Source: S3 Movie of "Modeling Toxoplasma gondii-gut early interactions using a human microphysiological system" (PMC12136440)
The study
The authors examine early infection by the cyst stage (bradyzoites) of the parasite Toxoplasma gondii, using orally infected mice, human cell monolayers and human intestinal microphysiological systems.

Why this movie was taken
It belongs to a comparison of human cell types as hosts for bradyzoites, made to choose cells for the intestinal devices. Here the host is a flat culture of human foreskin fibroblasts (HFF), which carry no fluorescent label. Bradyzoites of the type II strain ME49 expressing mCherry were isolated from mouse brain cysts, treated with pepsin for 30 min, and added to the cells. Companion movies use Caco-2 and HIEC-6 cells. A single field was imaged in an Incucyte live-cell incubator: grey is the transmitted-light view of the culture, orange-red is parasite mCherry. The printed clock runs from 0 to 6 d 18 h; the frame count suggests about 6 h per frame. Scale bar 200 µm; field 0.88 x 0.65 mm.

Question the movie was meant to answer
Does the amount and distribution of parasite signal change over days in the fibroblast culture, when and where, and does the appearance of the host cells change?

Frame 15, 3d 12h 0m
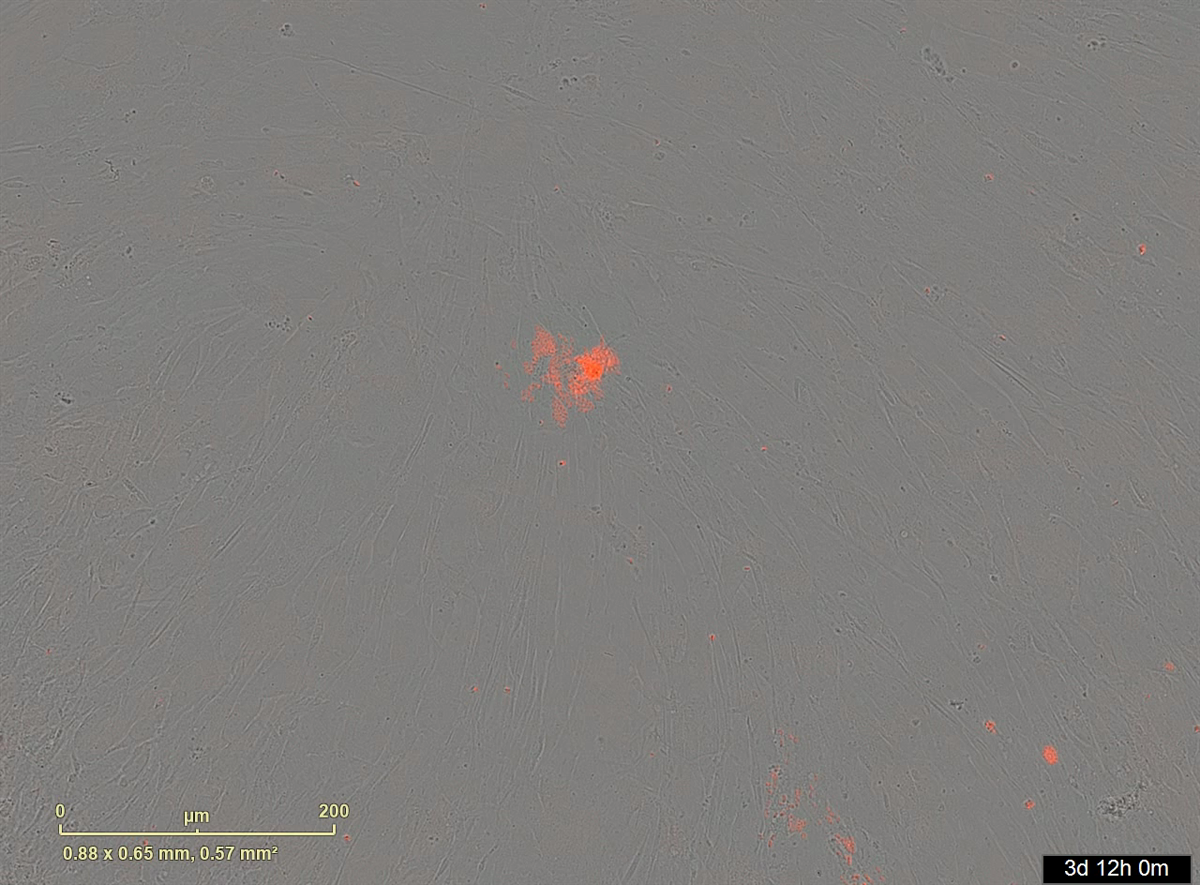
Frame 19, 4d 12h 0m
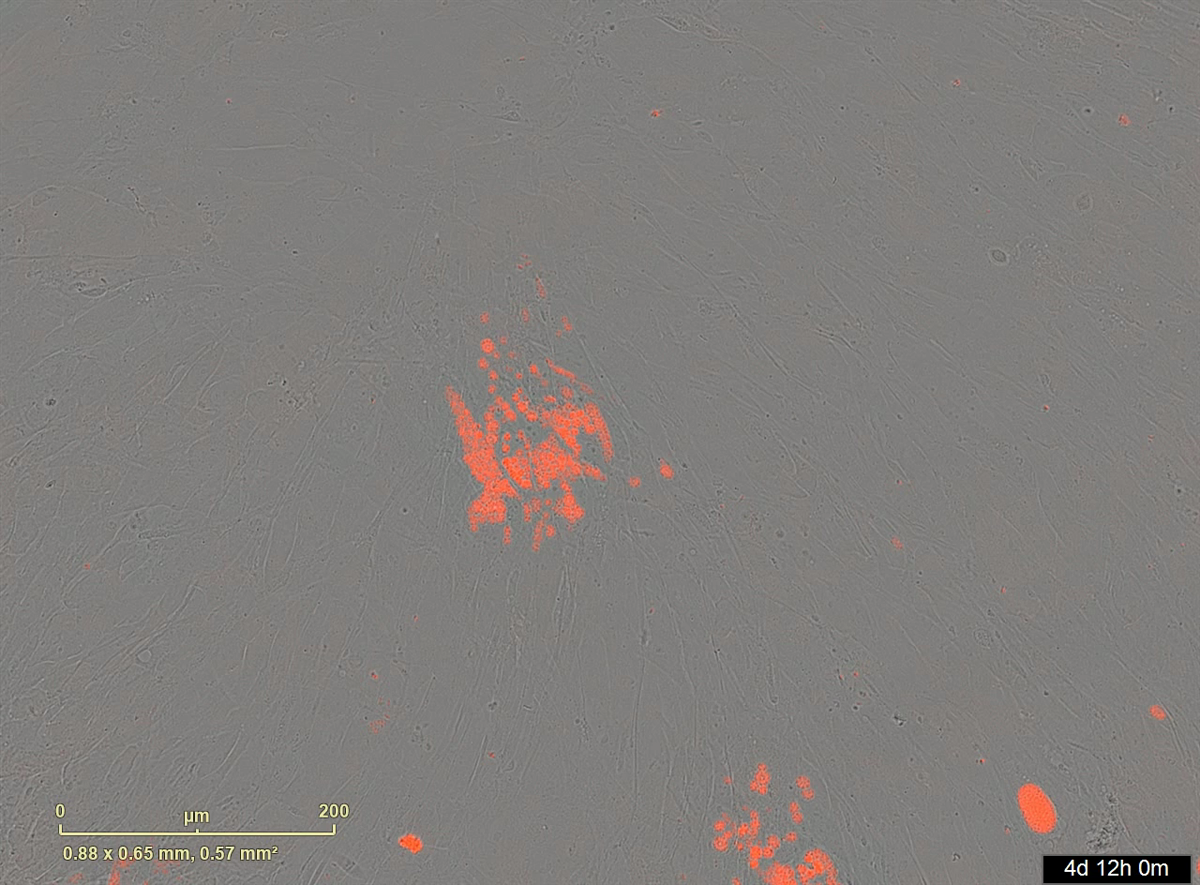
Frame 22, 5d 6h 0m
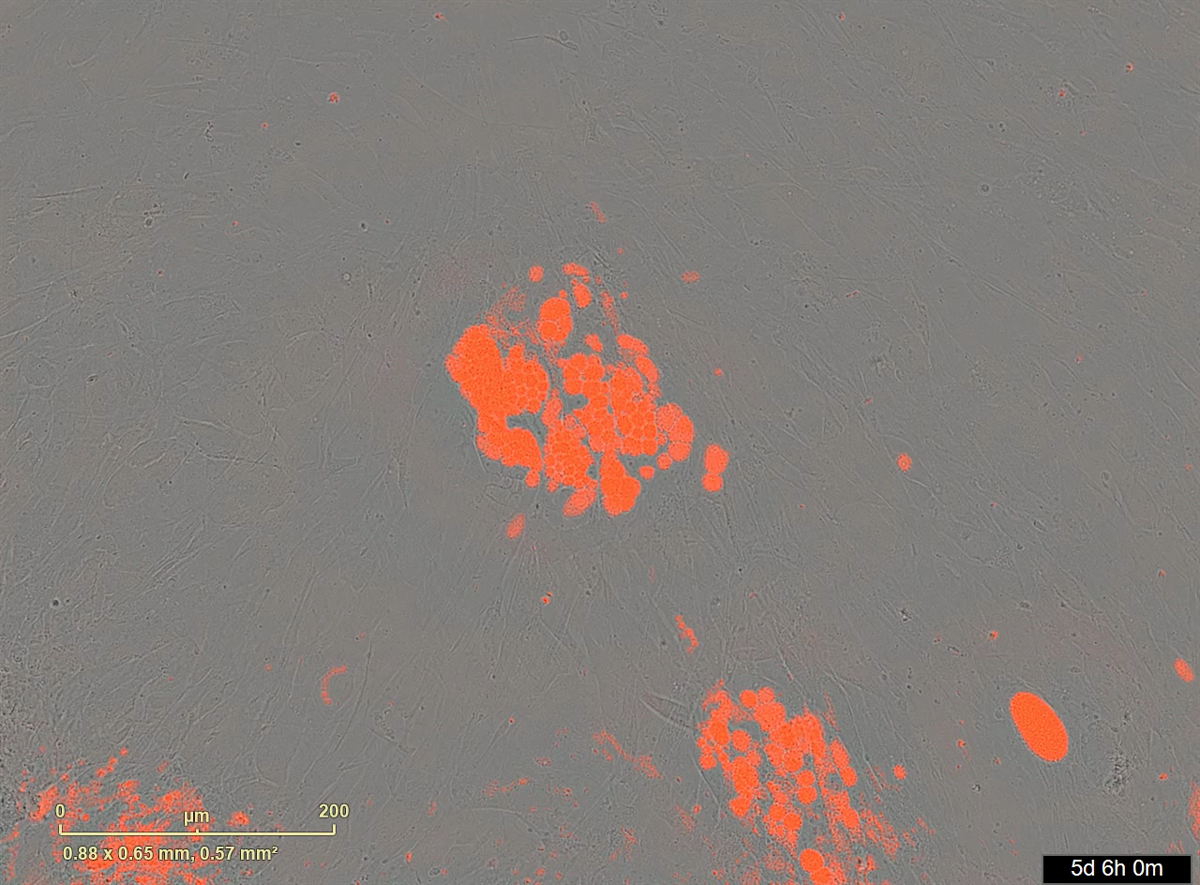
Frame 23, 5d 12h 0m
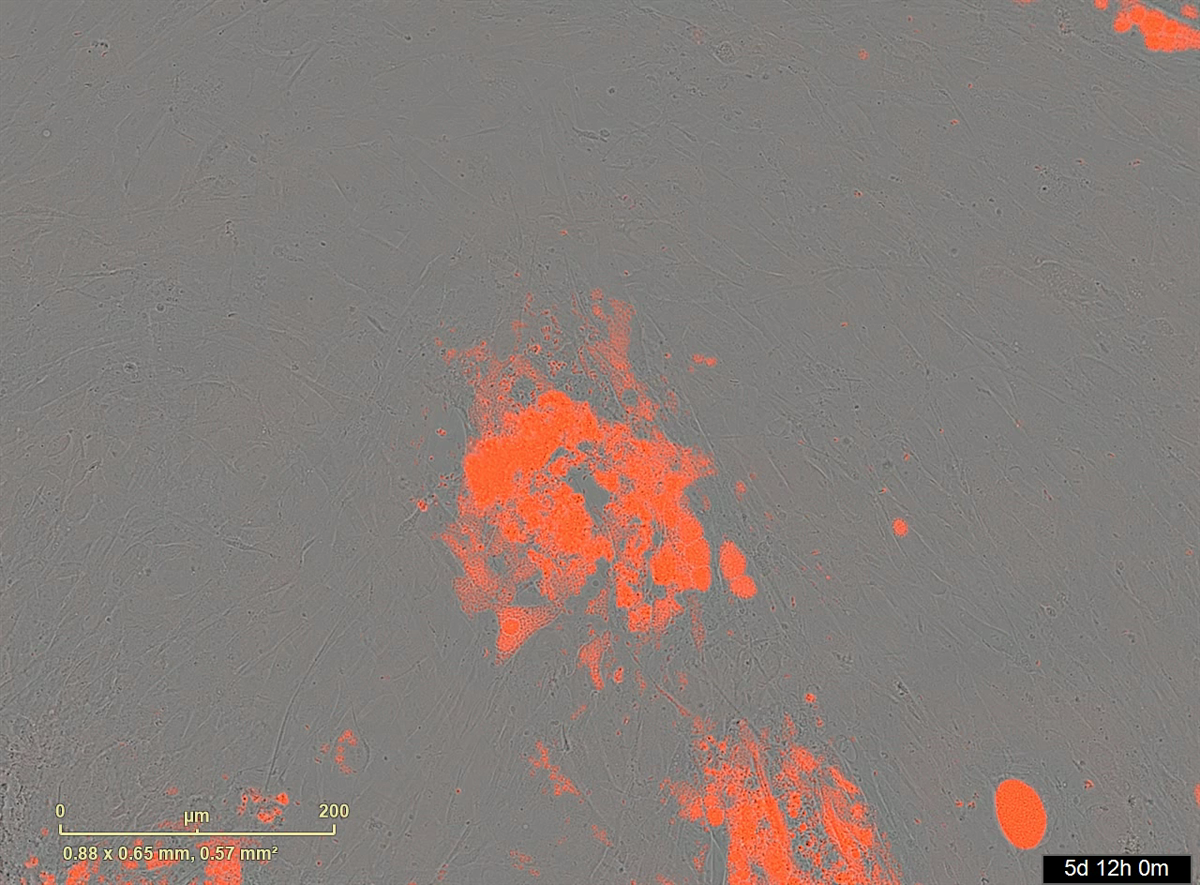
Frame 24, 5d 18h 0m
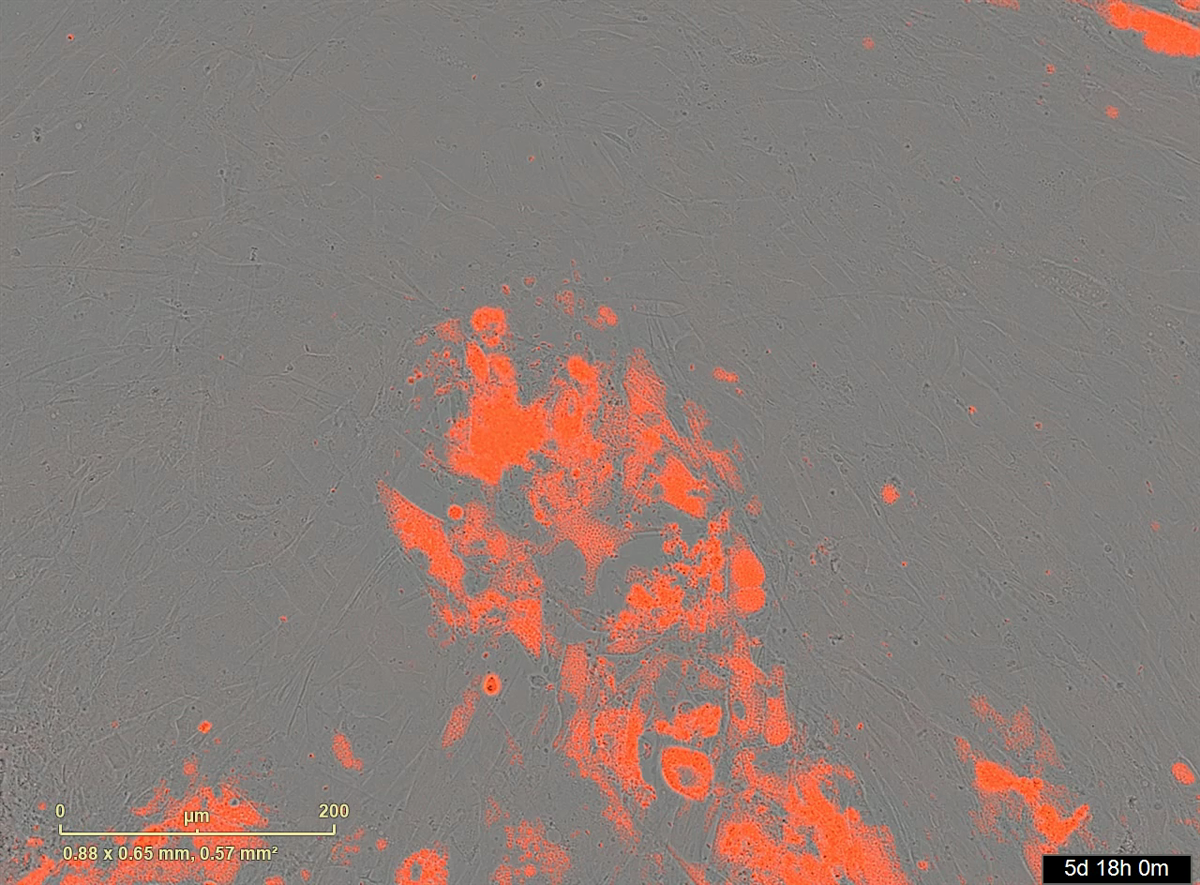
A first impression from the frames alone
One vacuole grows far past the size at which earlier vacuoles burst, then plateaus. Seen: a focus that is still small when the first two vacuoles break open (3d 6h to 3d 12h) grows from about 13 µm to nearly 60 µm long. It keeps a smooth oval outline, hardly grows between 5d 6h and 5d 12h, and disappears as an oval by 5d 18h. Earlier vacuoles dispersed at about 20 to 27 µm. Known: egress is triggered by calcium and cGMP signalling and by vacuole conditions, and type II strains can form cysts. Inference: this lineage may have an egress delay, a partly cyst-like wall, an unusually accommodating host cell, or several merged or stacked vacuoles that look like one. Its oval shape along the local fibroblast axis suggests one host cell is stretched around it. Size alone therefore does not set egress time here.

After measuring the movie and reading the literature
One parasite vacuole outgrew its neighbours before bursting
In one fibroblast culture, 1 of 3 Toxoplasma vacuoles that could be followed until they burst appeared about a day late, grew about as fast as the other two, but stayed whole for roughly twice as long and reached over three times their area; why is untested.

Does a Toxoplasma vacuole burst because it has reached a certain size? In this field the three vacuoles that can be followed to their end say not by size alone, but three is few and the cause cannot be tested here.

The observation holds. The vacuole beside the debris clump is traceable from a small dot at 2d 18h. It becomes one rosette, then a smooth oval of 60 x 32 µm at 5d 6h and 54 x 36 µm at 5d 12h, and is scattered by 5d 18h. Two early vacuoles were last seen whole at 26 x 22 and 19 x 14 µm. The late one reached 3.4 and 7.3 times their area at last sight, and the ranking holds at every threshold. A third early vacuole was lost at the scale bar.

Aligning the tracks at equal size separates growth from release. The late lineage is 25 to 28 h behind, grows at a similar pace, and then stays whole 54 to 60 h, against 27 to 33 and 22 to 28 h. It slows towards the end; the stated plateau is two frames in which length falls as width rises.

Fast growth argues against a cyst, though the paper's own stained cysts include large smooth ovals in HFF under cyst-inducing conditions, so without stain this is not excluded. Growth from one dot argues against merging, but a plaque lobe with clear septa looks seamless 6 h later. An egress delay ending in mechanical rupture, as in DGK2 mutants, would look like this too.

The companion movies give only partial support. In HIEC-6, one smooth pair reaches 45 and 44 µm and scatters within the next 6 h. The larger has 63% of the fibroblast vacuole's area. Other large bodies there may be rounded host cells, so the first reader's refuting condition is not fully met. Caco-2 shows none. There is no second HFF movie. In the HFF plaques, vacuoles of only about 10 to 15 µm, many to a cell, are released some 42 to 48 h after the first bursts, so release size clearly varies. Load per host cell, room in the cell, or lysis of the nearby plaque just before could each explain this; all are inference.

The paper measures total red area; S10B follows one vacuole to about 25 µm without its burst. I read this as one real example of normal variation in vacuole lifetime, possibly an outlier. Many single-vacuole tracks, with host nuclei, stage markers and shorter intervals, would decide.

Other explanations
1. Intrinsic egress delay with mechanical rupture: about 10%. For: size is an outlier, growth slows before rupture; DGK2-deficient parasites make enlarged vacuoles that rupture mechanically (PMC6532924). Against: no genetic or drug test; nothing seen requires it.
2. Partly cyst-like vacuole: about 9%. For: the source paper's own DBA-positive ME49 cysts in HFF include large smooth ovals after 12 days (S6B). Against: those were in pH 8.1 medium at 33 C; this one grew as fast as early vacuoles and then dispersed; HFF did not support bradyzoite-to-bradyzoite replication in PMC10653814. Unstained, so not excluded.
3. Merged or stacked vacuoles: about 8%. For: no z; a plaque lobe with septa at f21 looks seamless at f22, so a lack of septa late proves nothing. Against: single rosette from one dot and smooth oval throughout.
4. End triggered from outside by lysis of the neighbouring plaque at f22-24: about 20%, compatible with any of the above since it explains only the end. For: timing and approach; loss of host integrity, low potassium and low pH are known triggers. Against: 6 h frames cannot order events; a small vacuole at the right edge stays whole at f24-25.
5. Threshold, focus or splicing artefact: under 1% (only f29 repeats f28). Remaining few percent: unlisted causes.

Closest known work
Nearest opened: PMC12136440 S10B (source): same host and assay, one vacuole followed to a large oval; differs in strain (EGS), size (25 µm), and no burst or comparison.
PMC10653814 (opened by passages): brain ME49EW bradyzoites recrudescing in fibroblasts and astrocytes, about 6 h division, multi-invasion of nearby cells; fixed vacuole counts, no lifetime of single vacuoles.
PMC6532924 (review, opened by passages): natural egress after about 5-6 division cycles; DGK2 loss gives enlarged vacuoles that rupture. Same look; differs in being a mutant.
PMC12917143 (opened): bradyzoite subtypes with different growth and fates; possible source of late start; no egress timing in the passages read.
PMC9113570 (opened): natural egress imaged about 48-52 h, pH not size. PMC6283583 (opened): vacuole shape in 2D and 3D Vero cells.
PMC6751312 (not opened, abstract start): enlarged 'bubble' vacuoles in delta-gra17 ME49, a mutant.
Left as new: one wild-type single-vacuole track from dot to burst at about 55-60 µm with two size-aligned comparators.

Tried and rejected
Phase-correlation drift: locked on a static background; debris clump used as landmark for the early frames instead, automatic detection failing from f23. Integrated mCherry: overlay saturates. Lack of septa as proof of one vacuole: rejected. Vacuole C as a third early burst: rejected. Growth plateau as a full stop: rejected. My first claim that HIEC-6 commonly shows the same giants: narrowed after closer crops showed a lumpy, possibly rounded host cell; only one smooth pair is kept, and it is smaller.

